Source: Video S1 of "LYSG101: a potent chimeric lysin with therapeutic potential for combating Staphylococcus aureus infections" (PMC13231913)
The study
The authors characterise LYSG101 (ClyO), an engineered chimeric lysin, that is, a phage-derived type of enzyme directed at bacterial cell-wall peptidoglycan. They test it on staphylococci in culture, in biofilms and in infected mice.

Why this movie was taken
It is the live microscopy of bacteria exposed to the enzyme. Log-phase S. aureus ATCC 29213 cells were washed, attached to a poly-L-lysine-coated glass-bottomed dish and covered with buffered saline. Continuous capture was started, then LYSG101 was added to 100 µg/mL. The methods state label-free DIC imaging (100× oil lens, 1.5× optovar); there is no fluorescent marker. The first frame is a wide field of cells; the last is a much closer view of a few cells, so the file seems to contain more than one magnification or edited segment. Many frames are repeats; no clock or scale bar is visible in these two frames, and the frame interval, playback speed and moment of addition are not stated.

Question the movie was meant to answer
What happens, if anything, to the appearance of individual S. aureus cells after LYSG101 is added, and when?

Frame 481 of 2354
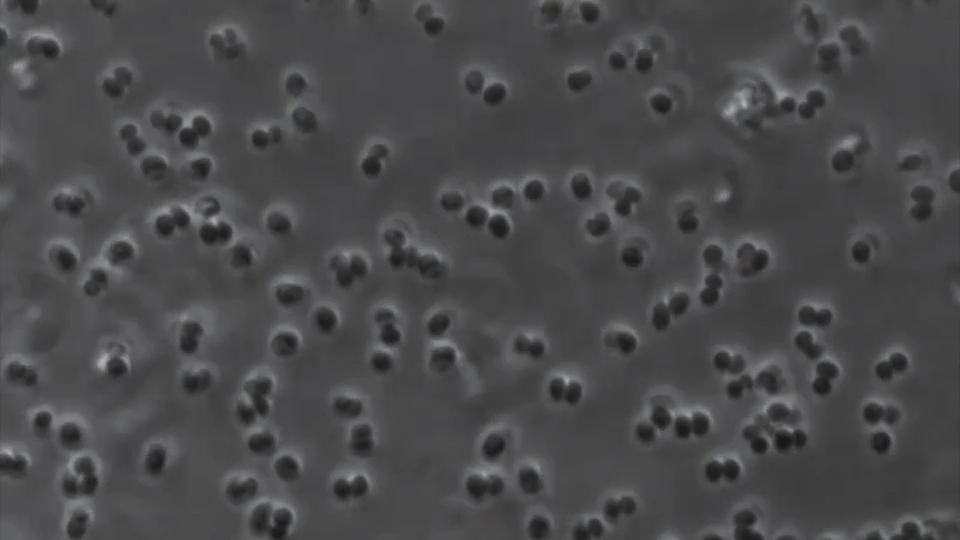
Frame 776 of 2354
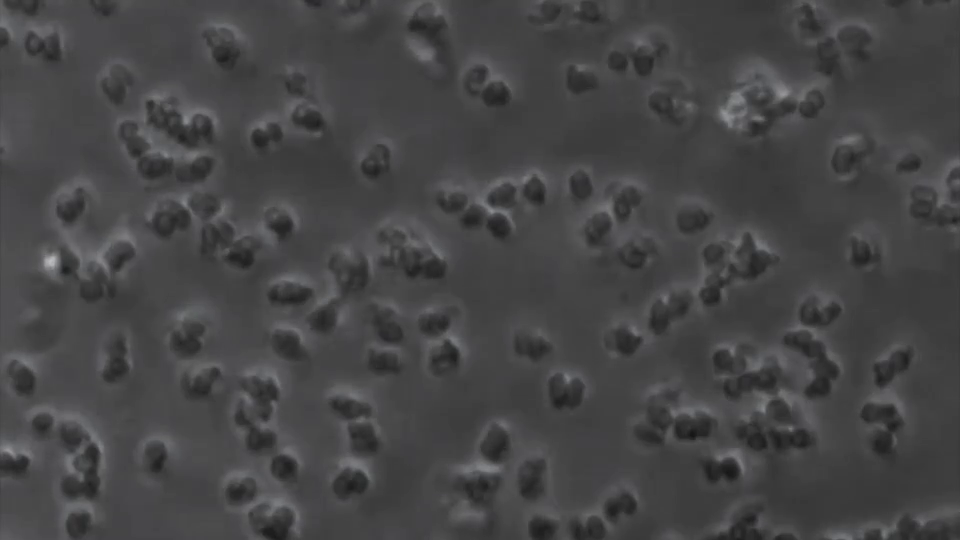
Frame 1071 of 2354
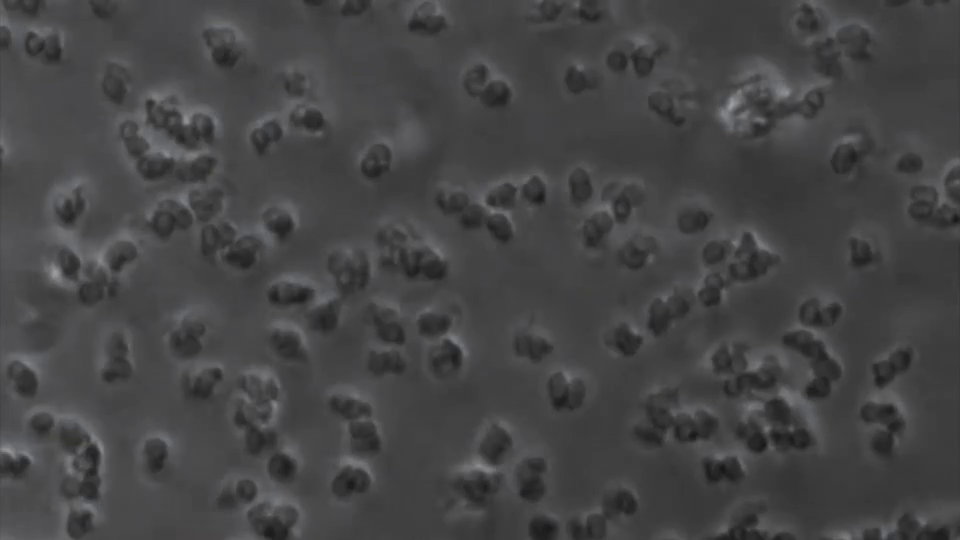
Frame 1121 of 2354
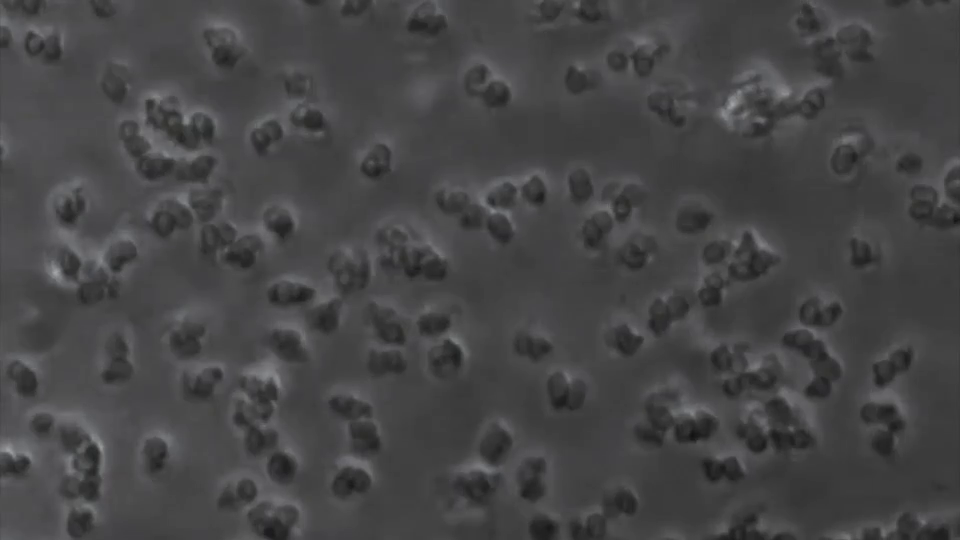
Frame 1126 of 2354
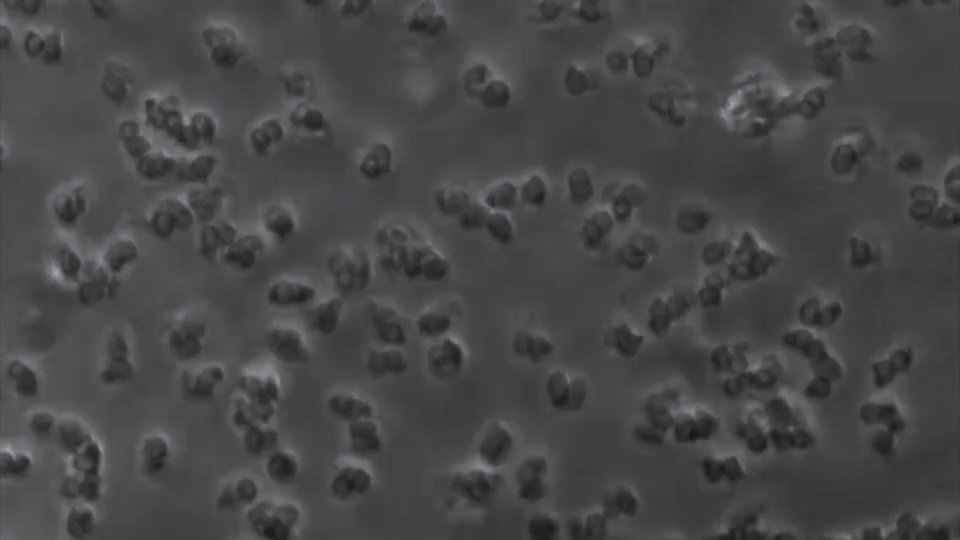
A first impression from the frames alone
Round coccus becomes a flat-sided, apparently two-halved block. Frames: a compact dark coccus flattens around 605 and by 739-1121 is a rectangular body with what look like two darker halves. The upper coccus of the lower enlarged pair also becomes trapezoidal with a flat top by 1545. Knowledge: log-phase S. aureus cells often carry a forming septum, and each new division plane differs in orientation from the last. Inference: in these cells the wall may yield as a ring around a developing or future division plane, moving two caps apart. This contrasts with the localised lobes that lie away from existing junctions. A hidden daughter rotating into view is the main alternative.

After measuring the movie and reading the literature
Round bacterium turns blocky; cause not shown
One of 13 measured single round staphylococci clearly became a flat-sided block after a wall-cutting enzyme was added, but its "two halves" showed up only after its contents had faded, so the film does not show a wall opening along a division plane.

What would settle this, a septum label with optical sections and an untreated control, is not in the files. One test that might have supported the division-plane idea came out against it. Daughters in pairs seemed to widen more across the pair in 10 of 12 (p=0.04), but from the pre-enzyme baseline it was 6 of 12 (p=0.97). My earlier figure of 11 of 12 was wrong.

LYSG101 cuts the wall that holds S. aureus round against internal pressure. The first reader saw a round coccus become a two-halved block and suggested that its wall yielded as a ring at a division plane.

The block is real in that cell. It starts 17-18 px across, widens to 25-26 px while its height stays 18-20 px, then fades, turns flat-sided and reaches 38 by 20 px. Estimated drift is at most 1.5 px. It is uncommon: one clear case in 13 single cocci, with boxy bodies in two of 12 pairs. The close-up is a replay of one of these pairs.

The halves are weaker. The central dip is at most 0.2 grey at sampled frames to 773 and reaches 3.0 at 861, after the core faded. The same measure sees the gap in 9 of 12 known pairs, so it can miss a septum. After frame 713 growth is 11 px right and 1 px left. Across 13 single cocci, 7 grew at least 5 px on one side with little opposite, but only 3 are free of neighbours; none grew that much on both sides. Six did not meet the one-sided criterion.

This fits the authors' account, swelling then rupture and extrusion at one site, better than two caps moving apart. It is not proof: both edges moved early in the main cell, and extrusion does not explain its flat left face. A hidden partner rolling into view is also possible, as several single-looking cells have blurred neighbours.

I do not claim directional swelling for the field. Cells were less round than before enzyme in 11 of 13 (p=0.012), but only 9 of 13 changed that way from just after addition (p=0.27), and the light shifted at addition. Axes shared an image direction beforehand.

S. aureus normally elongates across its septum, theory predicts division-site death after early wall cutting, and exebacase causes local wall expansion. What remains new is a rare end shape of unknown cause.

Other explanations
1. Hidden daughter below, rolling into view. About 20%. For: several apparently single cells have a blurred partner; rolling on a fixed base gives constant height with one edge moving more. Against: no blurred partner seen at this cell in frames 1-61; rectangular rather than two-circle outline. Not excluded without z-sections.
2. Wall yields as a ring at a division plane, two caps separate (first reader). About 15%. For: constant height, both edges moving early. Against: no central dip at sampled frames to 773; 0 of 13 single cocci grew by 5 px on both opposite sides after 521. The dip test misses 3 of 12 known pairs, so the absence is weak. The pair test failed: measured from frames 205-260, daughters widened more across than along the pair in 10 of 12 (p=0.04), but measured from before enzyme it was 6 of 12 (p=0.97).
3. Focus, illumination or compression. About 10% for the block; more for the small early changes. Brightness and light plane shift at addition; a bright crescent lies against the flat top. Estimated drift is at most 1.5 px, too little for a 20 px widening.

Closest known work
Nearest: PMC13231913 (source, opened): swelling, then single-site rupture and extrusion in this movie. Left as new: only that one of 13 measured single cocci, and bodies in two pairs, ended flat-sided.
PMC10580946 (opened): exebacase on S. aureus, localized wall expansion likely with extrusion of contents. Same kind of event, other lysin; no block or septum claim in the passages read.
PMC4557339 (opened, passages): untreated S. aureus elongates perpendicular to the division septum, and reshaping needs hydrolysis and turgor. No external lysin in passages read.
PMC12607732 (opened, passages): model in which wall hydrolysis before septum completion gives lysis at the division site. Theory for the first reader's idea; not a lysin movie.
PMC7427965, PMC5821461 (abstracts only): division planes and prolate shape.

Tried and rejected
Correction: my first report said 11 of 12 pairs; the printed values give 10 of 12, and 6 of 12 from the pre-enzyme baseline (p=0.97). Pair evidence for an axis is withdrawn.
Aspect ratio of 13 single cocci at frames 480-545: higher than before enzyme in 11, lower in 1, equal in 1 (median 1.10 to 1.15; p=0.011 in a check, 0.012). Measured from just after addition (205-300) it is 9 of 13, p=0.27. As light changed at addition, general directional swelling is not established.
Long axes already shared an image direction before enzyme (axial R 0.50) and less later (0.32); pre and late axes differed by a median 20 degrees, so persistence of a cell axis may be optical.
A check returned no output. A check tracked some merged cells. A check missed lysis in cells 99 and 104, so its +23% versus +4% is not used. Ten searches found no report of box-shaped lysin-treated cocci; this is not proof of absence.

